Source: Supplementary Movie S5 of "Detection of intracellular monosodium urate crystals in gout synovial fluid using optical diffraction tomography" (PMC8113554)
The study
The authors use optical diffraction tomography (ODT), a label-free method that reconstructs the 3D refractive index (RI) of a sample, to image MSU crystals, the crystals that cause gout. They image synthetic crystals alone, crystals added to cultured macrophages, and synovial fluid cells from patients.

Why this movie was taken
It is the time-lapse in a murine macrophage line, RAW 264.7, accompanying a similar one in human THP-1 macrophages. Live, unstained RAW 264.7 cells are filmed with synthetic MSU crystals (10 µg/mL). It is a single-panel 3D rendering coloured by RI: material with RI ≥ 1.385, the range assigned to MSU crystals, is purple; the meaning of the other colours (brown-orange, pale cyan) is not stated. The box has numbered X and Y axes (unit not printed, probably µm). The printed clock runs from 0 to 2 h 20 min 41 s over 60 time points, about 2.4 min apart on average. The viewing angle differs between the first and last frames, so changes in apparent position or orientation may come from the rendering.

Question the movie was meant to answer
How do the macrophages and the crystals behave relative to each other over time, in position and in shape?

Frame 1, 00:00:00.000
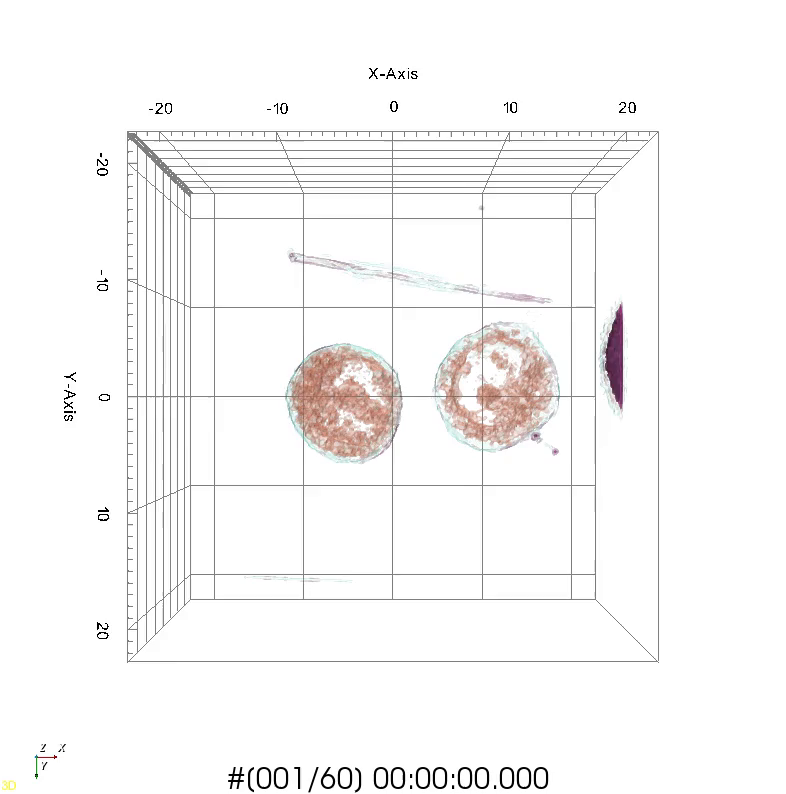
Two RAW 264.7 macrophages lie beside monosodium urate crystals in a label-free system where contrast comes from refractive index, which rises with dry mass. Macrophages normally probe their surroundings with actin-driven ruffles and filopodia, bind particles and engulf them into phagosomes. In other work, MSU binds membrane lipids directly and this can trigger Syk-dependent uptake, shown mainly in dendritic cells (PMC5796913), and swallowed crystals can damage lysosomes and activate the NLRP3 inflammasome. RAW 264.7 cells lack the adaptor ASC (PMC6763728), so this line suits the study of contact and uptake better than IL-1β release. The movie asks whether cells approach, reshape around or move the crystals.

At the start, both cells are rounded, about 12 axis units across, with smooth outlines and no obvious protrusions, so they are probably weakly spread. Granular, denser cytoplasm surrounds paler interior regions; in the cell nearer the dense edge body, the pale zone holds a compact mass, plausibly a nucleus with its nucleolus. A needle about 26 units long, partly in the MSU index range, lies just beyond both cells without apparent contact in this projection. At more than twice a cell's diameter, it would be hard to engulf whole. Two small dense particles sit at or near that same cell's margin, possibly crystal fragments. The dense body cut off by the volume edge could be a crystal aggregate, but its identity is uncertain.

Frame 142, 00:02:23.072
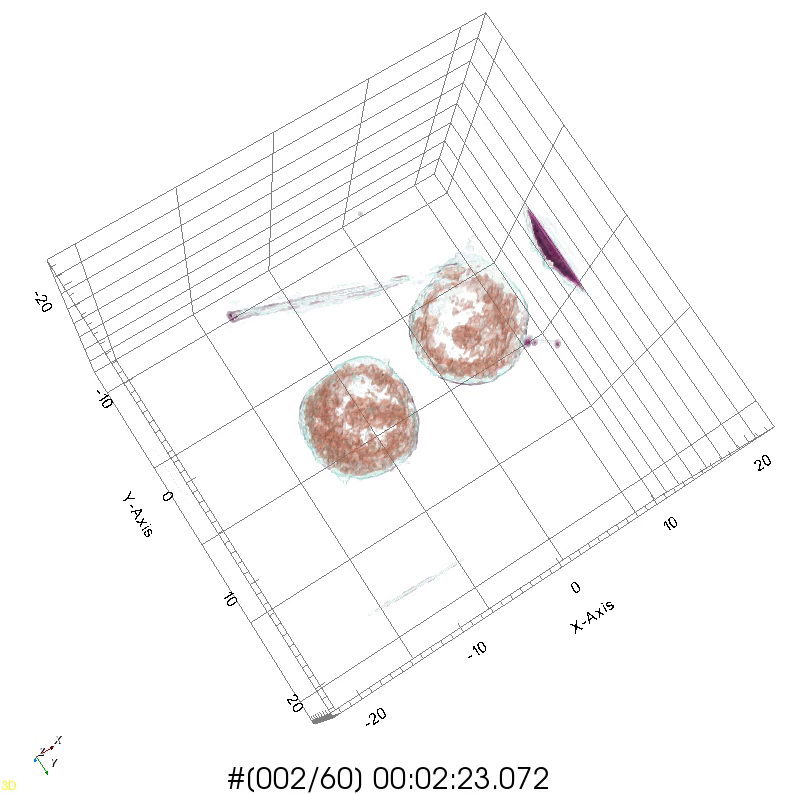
The macrophage nearer the dense edge body now appears to have made first contact with the needle. At time zero, a gap separated them from every viewing angle, so the crystal really lay outside the cell. By 2 min 23 s, the needle's near end has swung toward this cell and merges with its margin, where a small, low-index bulge has formed. The viewing angle is almost unchanged across this step, so rotation of the view alone is unlikely to explain the new bulge.

A few minutes is ample time for actin to push out a ruffle or filopodium, so the cell may have reached out and caught the tip. The needle could equally have drifted or settled against it; one time step cannot tell who moved first. The far end remains free, so this is contact at most, with no evidence of engulfment. The small dense particles stay at this cell's margin, and the other macrophage remains round and away from the needle.

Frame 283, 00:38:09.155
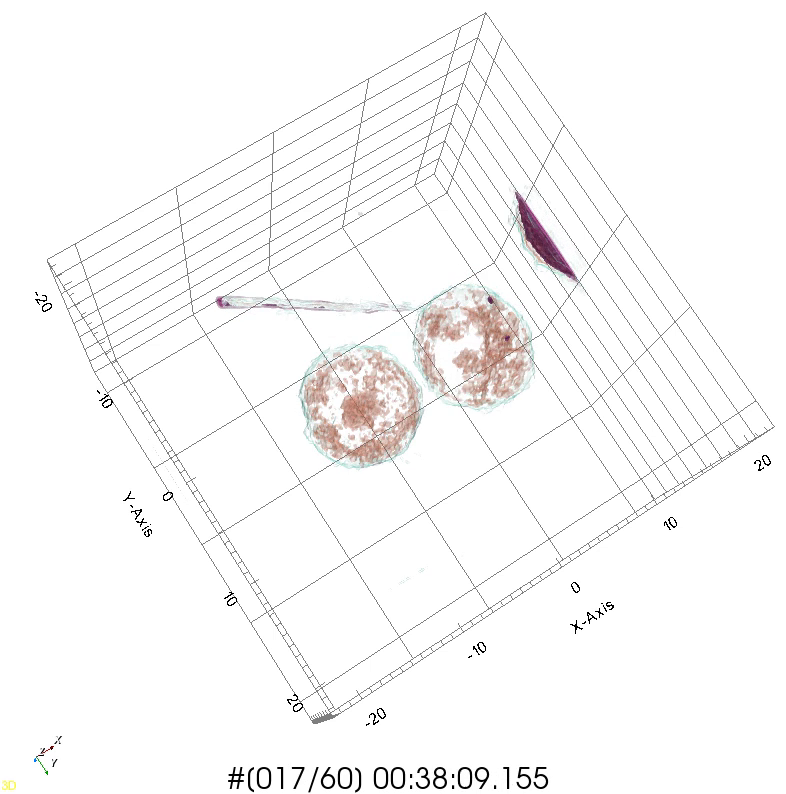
The macrophage touching the needle has probably bound or engulfed the small dense particles, while the needle itself stays outside. One particle sat on this cell's margin and one lay free beside it. By about 14 min neither is visible outside, and dense spots lie within the outline, often near its edge, changing position and number through 38 min. This fits actin-driven phagocytosis followed by transport of phagosomes, but particles carried along the cell surface would look the same in projection. Newly formed lipid droplets could also reach this index, and tiny transient spots in the other cell advise caution.

The early bulge is gone by 9 min, so it was short-lived. The needle's near end lies along the cell edge until about 33 min. At about 36 min the needle has pivoted by some 16°, its tip pointing into the cleft between the cells and passing close to the second one; by 38 min it has swung partly back and meets the first cell more end-on. Its overlap with the cell has not grown, which suggests loose tethering or repeated contact rather than progressive engulfment. The two macrophages have also moved closer, the gap between their granular bodies narrowing from about 4 to 2 units. Both show sparser dense cytoplasm, yet neither is measurably wider, so swelling or spreading is not indicated; a change in measured index within the same outline is all that can be said.

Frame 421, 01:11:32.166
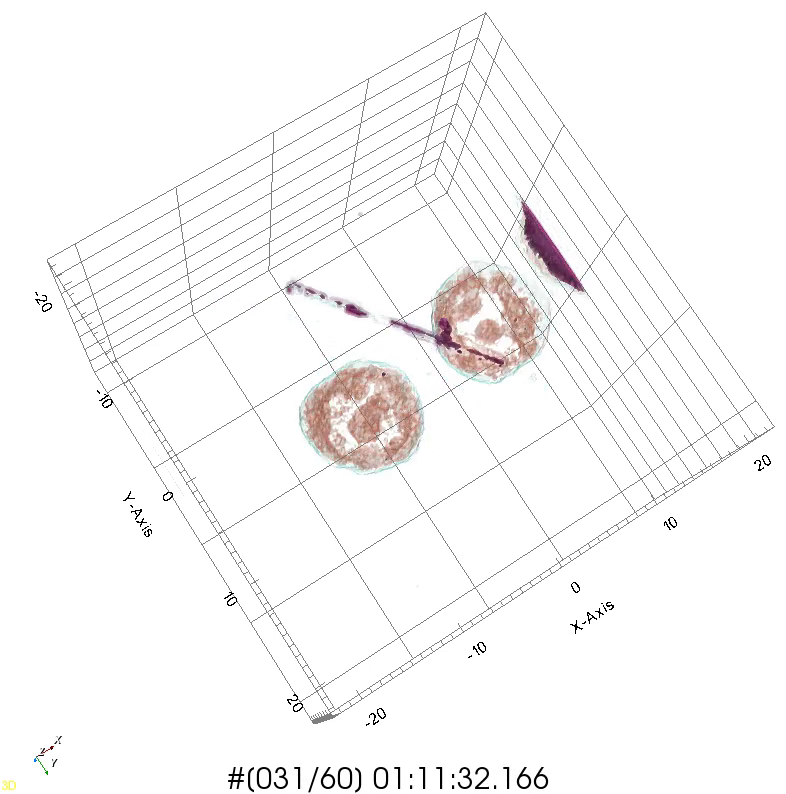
The macrophage nearer the dense edge body has probably begun to take in the needle, after a handover between cells. Between 48 and 50 min the needle swings by about 15° and its near end comes to lie against the second macrophage, while the first draws back slightly over the following minutes. By about 62 min its tip bridges both cells, and it is still lying along the second cell at 1 h 09 min. Then, within a single interval of 2.4 min, the needle shifts lengthwise by 6 to 7 units, over half a cell diameter, its far end following, and roughly a third of it overlaps the first cell as the second loses contact. Directed sliding at more than 2 units per minute fits actin-driven pulling into a phagocytic cup, but passive movement is possible and the needle could lie above or below the cell.

The cell's dense particle skirts the margin and juts from the outline at 64 min, so it may be surface-bound rather than swallowed. A dense clump now sits where the needle crosses the margin, possibly this particle brought there. The needle's gaps may reflect index thresholding rather than breakage. Both cells look denser again in that same single interval, with no change in width, as the needle and edge body also read denser; this is more likely a shift in the reconstructed index than a cell response.

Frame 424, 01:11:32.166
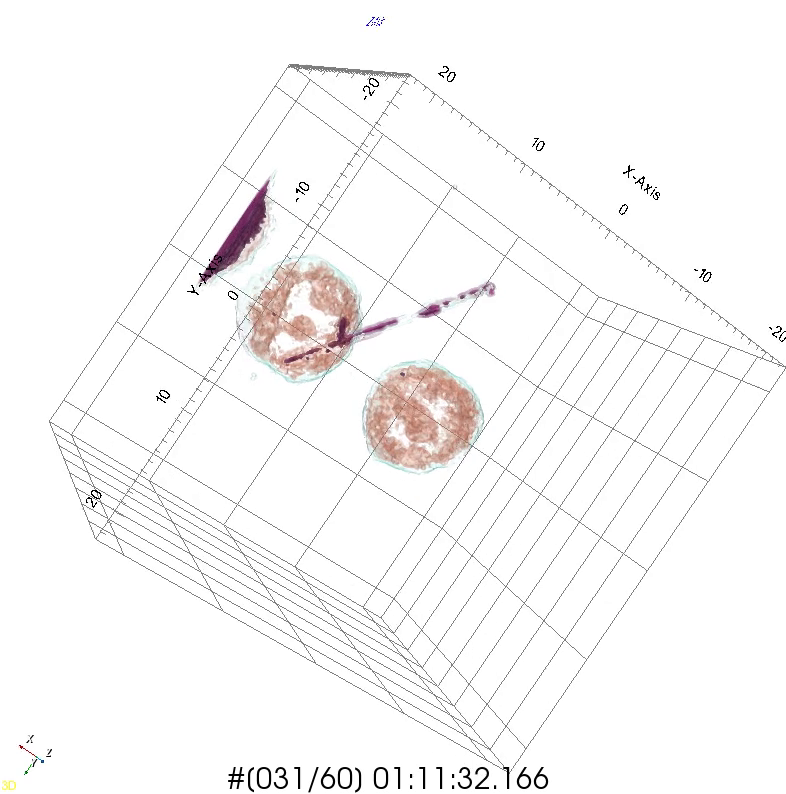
No biological time passes here: the clock stays at 1 h 11 min 32 s while the same volume is turned to show nearly its opposite face, so the swapped positions are not migration or crystal movement.

From this side the needle's inner third still overlaps the first macrophage, with the dense clump where it crosses the margin. It stays clearly visible from both faces rather than being veiled by cytoplasm from one. That modestly favours a needle within the cell's depth over one lying above or below. The rendering is translucent, however, and nearly opposite views give little parallax, so a sealed phagosome, an open cup and a surface groove remain possible. The long outer part is plainly free, so uptake is incomplete at most.

The pale zone still encloses compact masses, supporting nucleoplasm with nucleoli, and the needle appears to run alongside it through cytoplasm.

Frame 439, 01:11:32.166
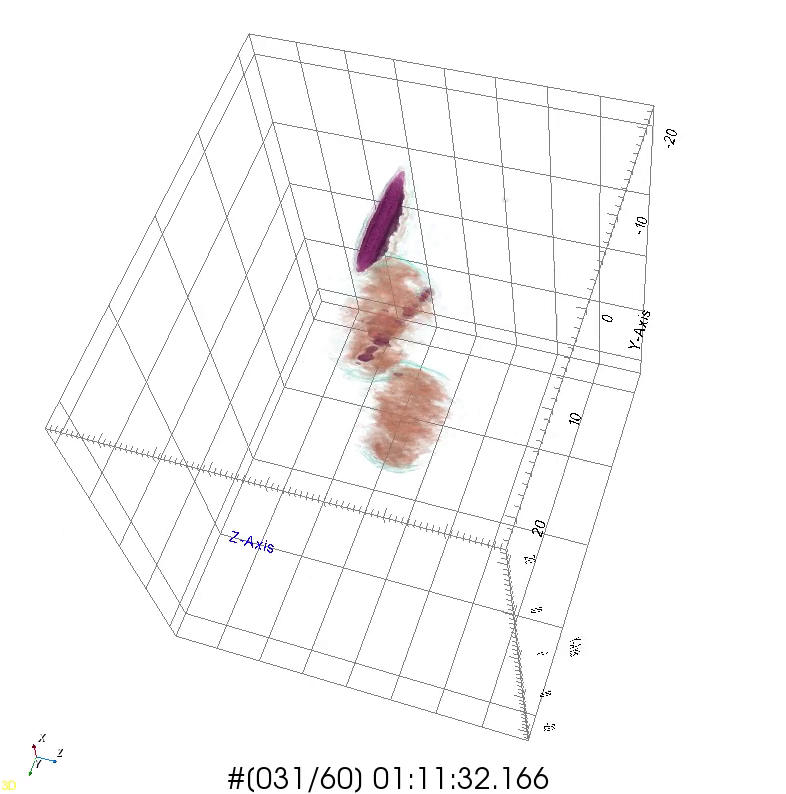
The system is paused at 1 h 11 min 32 s, but turning the volume toward a side view supplies the missing depth information: the first macrophage holds the needle's inner part within its own thickness. The crystal crosses the cell body with cytoplasm partly veiling it, and its tip stays inside the pale cell boundary instead of clearing the upper or lower surface. This strengthens the case for partial uptake over a needle merely lying above or below. A deep, membrane-lined groove or a phagocytic cup still open around the shaft would look the same, since no membrane is labelled and depth resolution is poorer. The outer needle now overlaps the cell only because it is seen foreshortened.

Both macrophages are thick, rounded bodies, somewhat shallower than they are wide, confirming weak spreading. The dense edge body lies at similar depth, so the first cell could probably reach it, though the gap seen face-on argues against contact now.

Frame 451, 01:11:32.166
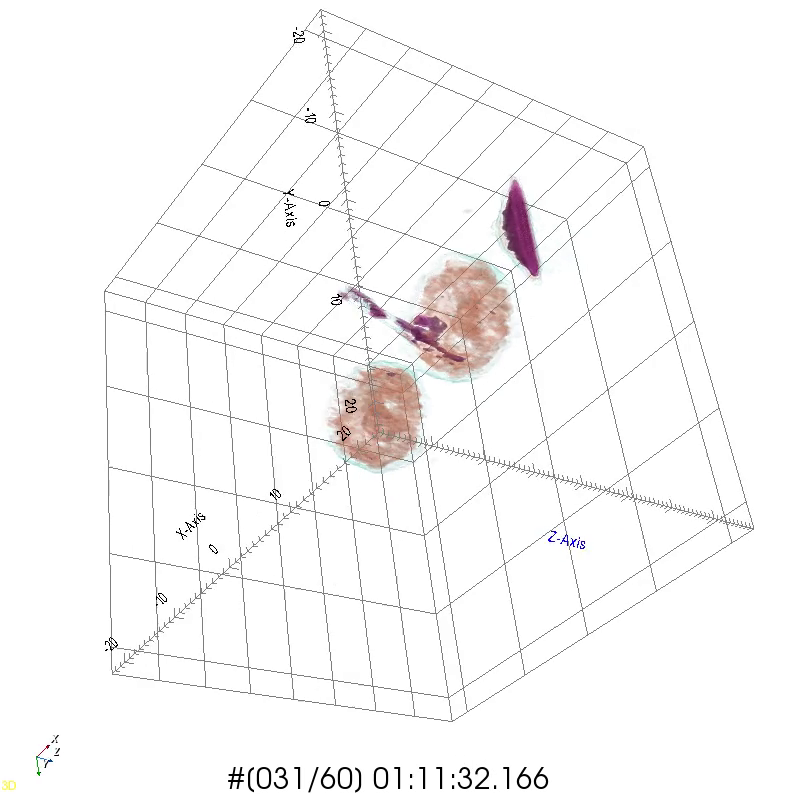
No biological time passes while the view turns through edge-on to the opposite oblique side, but the first macrophage's hold on the needle looks more peripheral than my last note implied. Seen nearly edge-on, the crystal lies toward one face of the cell, and from the new side its inner part runs through the cytoplasm near the margin facing the second macrophage, away from the cell's centre. That weakens my case for partial uptake: a shallow phagocytic cup or a crystal pressed into a surface groove fits about as well, although perspective and poorer depth resolution blur the distinction.

The dense clump remains against the shaft at the cell margin from these angles, so its association with the needle is unlikely to be a chance overlap. It is irregular, with a paler middle, and could be small crystals gathered at the contact site or compacted dense cytoplasm; index alone cannot say. The outer shaft remains free, and the second macrophage does not touch it.

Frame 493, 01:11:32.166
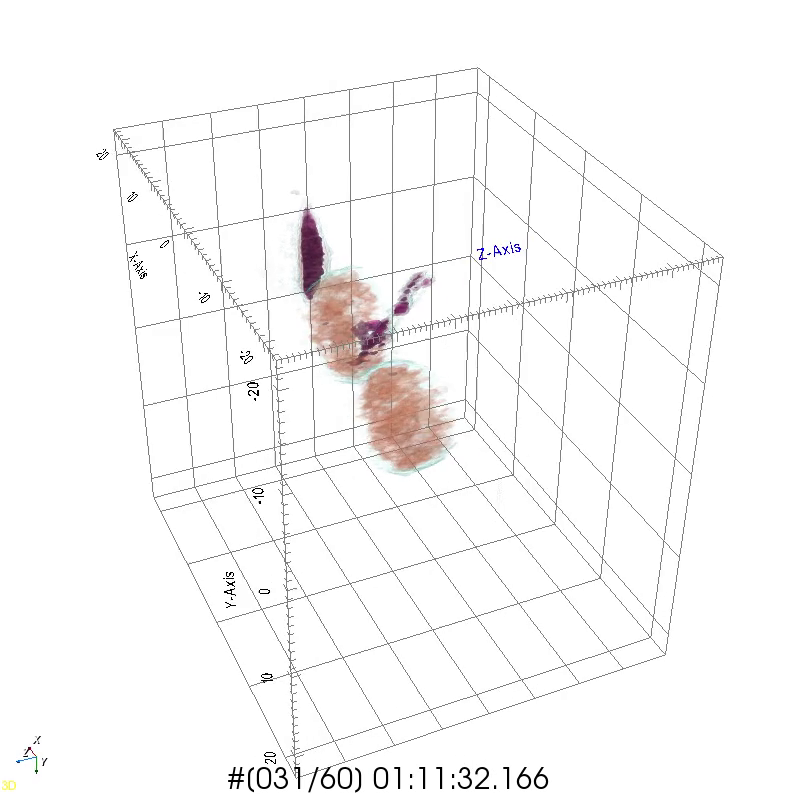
The cells and crystals are still held at 1 h 11 min 32 s, so the apparent meeting of the dense edge body with the first macrophage is only overlap along the line of sight; face-on, a gap remains between them.

As the view sweeps through face-on, the needle's inner part runs through the first macrophage's peripheral cytoplasm, alongside the pale region and its two compact masses, probably the nucleus and its nucleoli. The needle shows no sign of piercing or indenting this region. That suits either a phagocytic cup or a surface groove, and near edge-on views still do not show whether membrane closes over the shaft.

The second macrophage keeps one tiny dense spot near its margin, on the side toward the needle and first cell, from several angles. It is therefore probably a real structure, perhaps a lipid droplet or a crystal fragment left by its earlier contact with the needle, though index cannot distinguish these.

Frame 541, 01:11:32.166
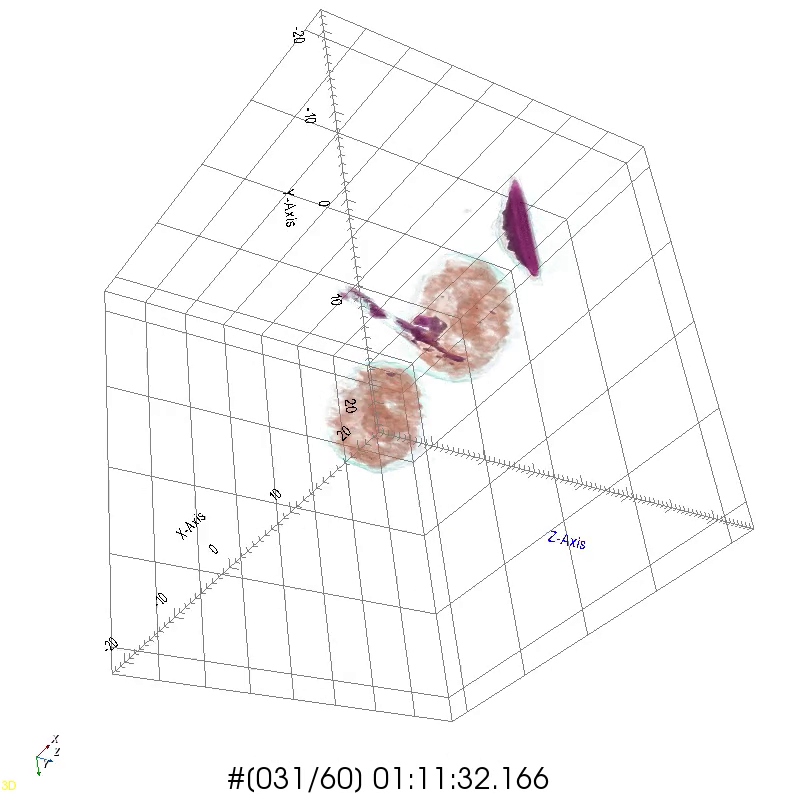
The macrophages and crystals remain paused at 1 h 11 min 32 s, so this turn adds evidence about depth but no new behaviour. The first macrophage still holds the needle's inner part off-centre: edge-on, the dense material lies toward one face of the cell, yet mostly within its outline. That fits a shallow phagocytic cup or a deep surface groove better than a needle passing through the cell's middle, but unlabelled membrane and poor depth resolution leave sealed uptake unresolved. The clump stays against the shaft from the opposite side too, so the two probably form one contact site.

The dense edge body shows a smooth, flat face where the imaged volume probably cuts it, and a ragged outer surface. Its nearly continuous high index favours a larger crystal aggregate over a macrophage with scattered inclusions, though its identity remains unproven. Only a part of it is therefore available to judge its contact with cells.

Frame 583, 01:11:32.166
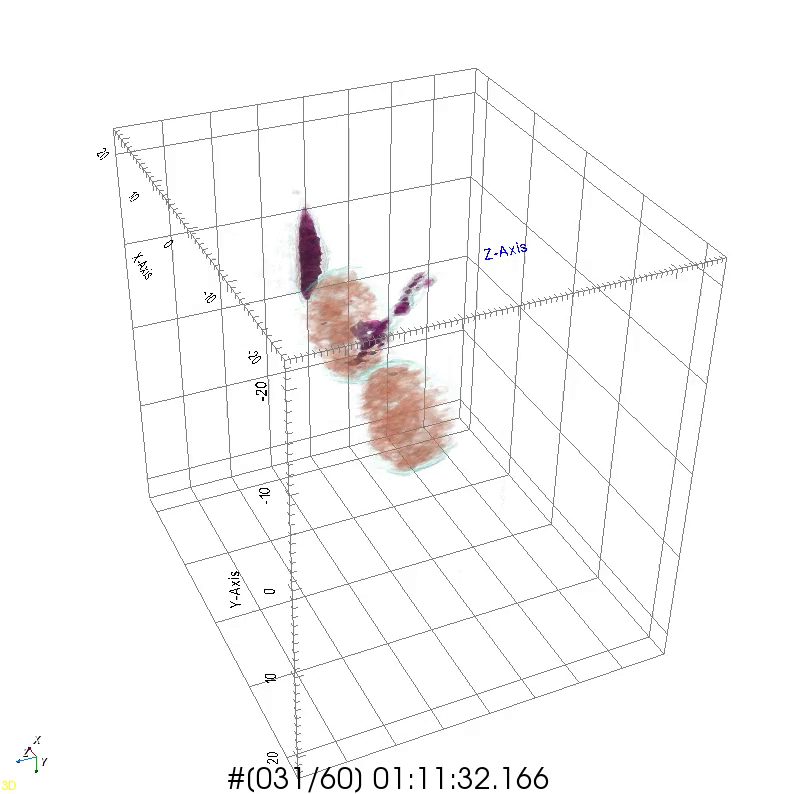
The macrophages and crystals are still paused at 1 h 11 min 32 s, so this turn shows arrangement, not behaviour. Seen nearly edge-on, both cells, the needle and the dense edge body fall within one shallow layer. The needle therefore lies roughly flat alongside the cells, probably because dense MSU crystals sink to the surface where the macrophages rest. Such settling would bring crystals within reach without the cells having to hunt for them.

The needle's dense segments stay collinear in the face-on views, with faint lower-index material bridging the gap outside the first macrophage. This supports a single crystal, thin enough in places to fall below the index threshold, over one broken by the cell. Its inner end still lies in that cell's peripheral cytoplasm, with the clump at the margin, and the long outer shaft remains free. Whether membrane encloses the inner end is still unresolved.

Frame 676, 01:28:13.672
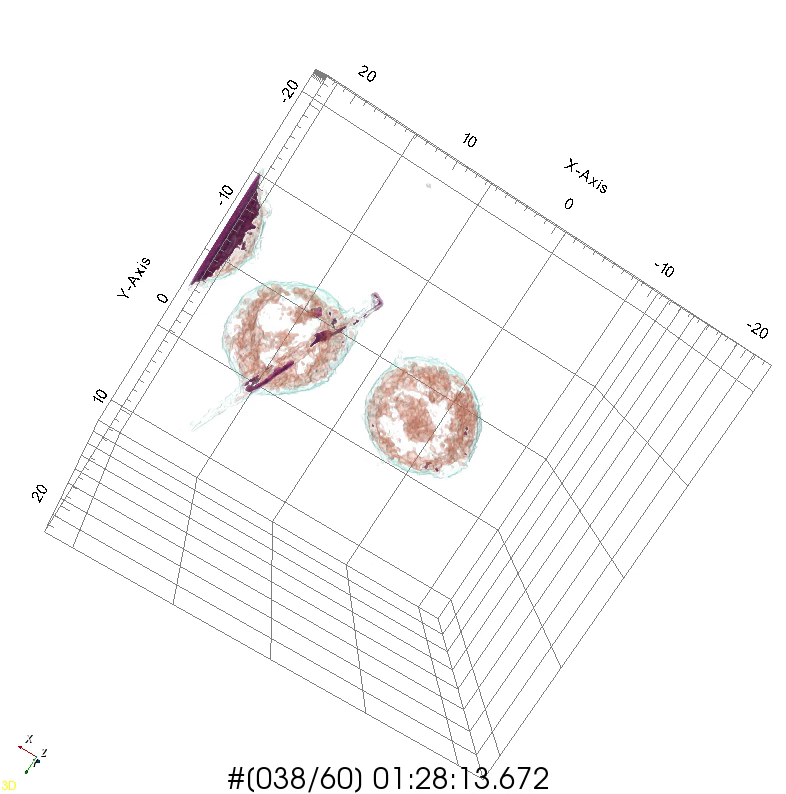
The first macrophage is now spanned by the needle, with both ends outside it. The crystal slid lengthwise as a rigid body, since a dense segment kept its place on the shaft while moving from outside to the cell margin. Between 1 h 14 min and 1 h 23 min the needle's outer end closed on the cell's centre by about 11 axis units, nearly a full cell diameter, at a fairly steady 1.2 units per minute, and then stopped. That pace suits actin flow dragging an attached crystal, though passive drift is possible.

A closed-ended phagocytic cup should stop the inner tip, yet it reached the opposite margin at 1 h 16 min and had emerged by 1 h 19 min. This weakens my earlier case for partial uptake and favours a membrane groove or open sleeve along the shaft; piercing through the cell is also possible. The outline became angular at the exit from 1 h 16 min to 1 h 21 min, suggesting adhesion or local stretching, but the cell kept dense cytoplasm and showed no collapse. The pale region changed shape, perhaps through nuclear displacement. The needle's brief fading at 1 h 14 min was probably index thresholding, since it recovered. The second macrophage stayed round and uninvolved.

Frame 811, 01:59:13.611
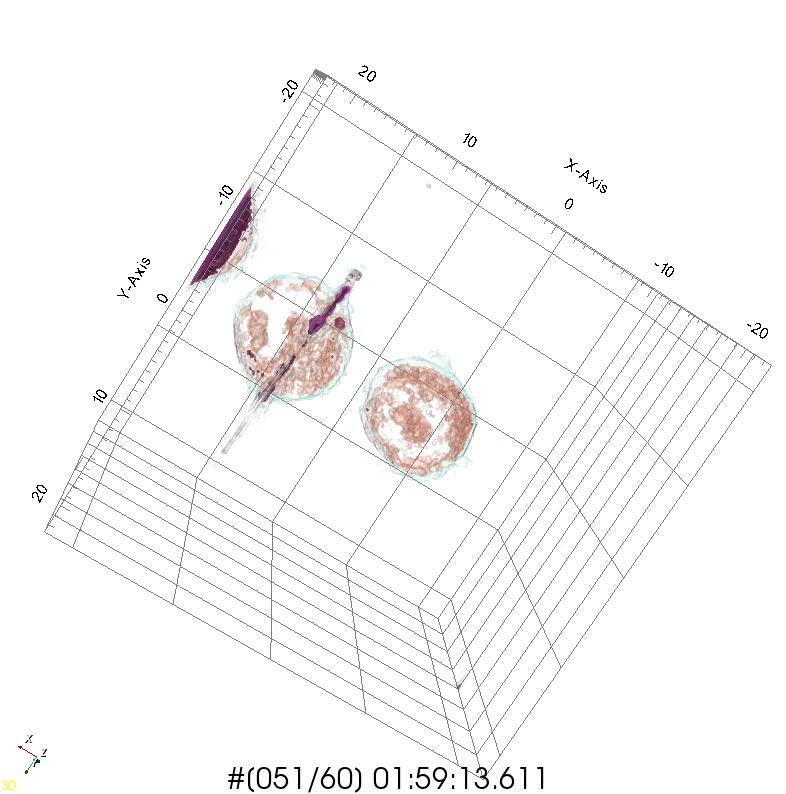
The first macrophage keeps hold of the needle but does not draw it in: the slide has stopped, and cell and crystal now move as a unit. From 1 h 31 min to 1 h 59 min the knobbed end stays 7 to 10 units from the cell's centre, and both ends remain clear of the cell body. By 1 h 47 min the cell has carried the needle, or been carried by it, about 3 units away from its place at 1 h 33 min and from the second macrophage; by 1 h 57 min it is back. Such joint movement suggests firm attachment. The outline is drawn out along the shaft at the plain end at about 1 h 40 min, toward the knobbed end at 1 h 45 to 1 h 47 min and at the plain end again near 1 h 50 min, then rounds by 1 h 54 min. This mild tenting suggests membrane adheres to the crystal and is under tension. The needle meanwhile pivots by about 27° in steps between 1 h 47 min and 1 h 57 min. Its visible length still reaches 26 units at times, as at the start, so the crystal remains intact.

The halt weakens my earlier reading of steady actin-driven pulling; intermittent tugging, cell rotation or passive pivoting would also fit. The needle now runs between the pale, probably nuclear region and the granular cytoplasm, as if the cell has repolarised or turned. Retained dense cytoplasm argues against major rupture. The second macrophage stays round and separate.

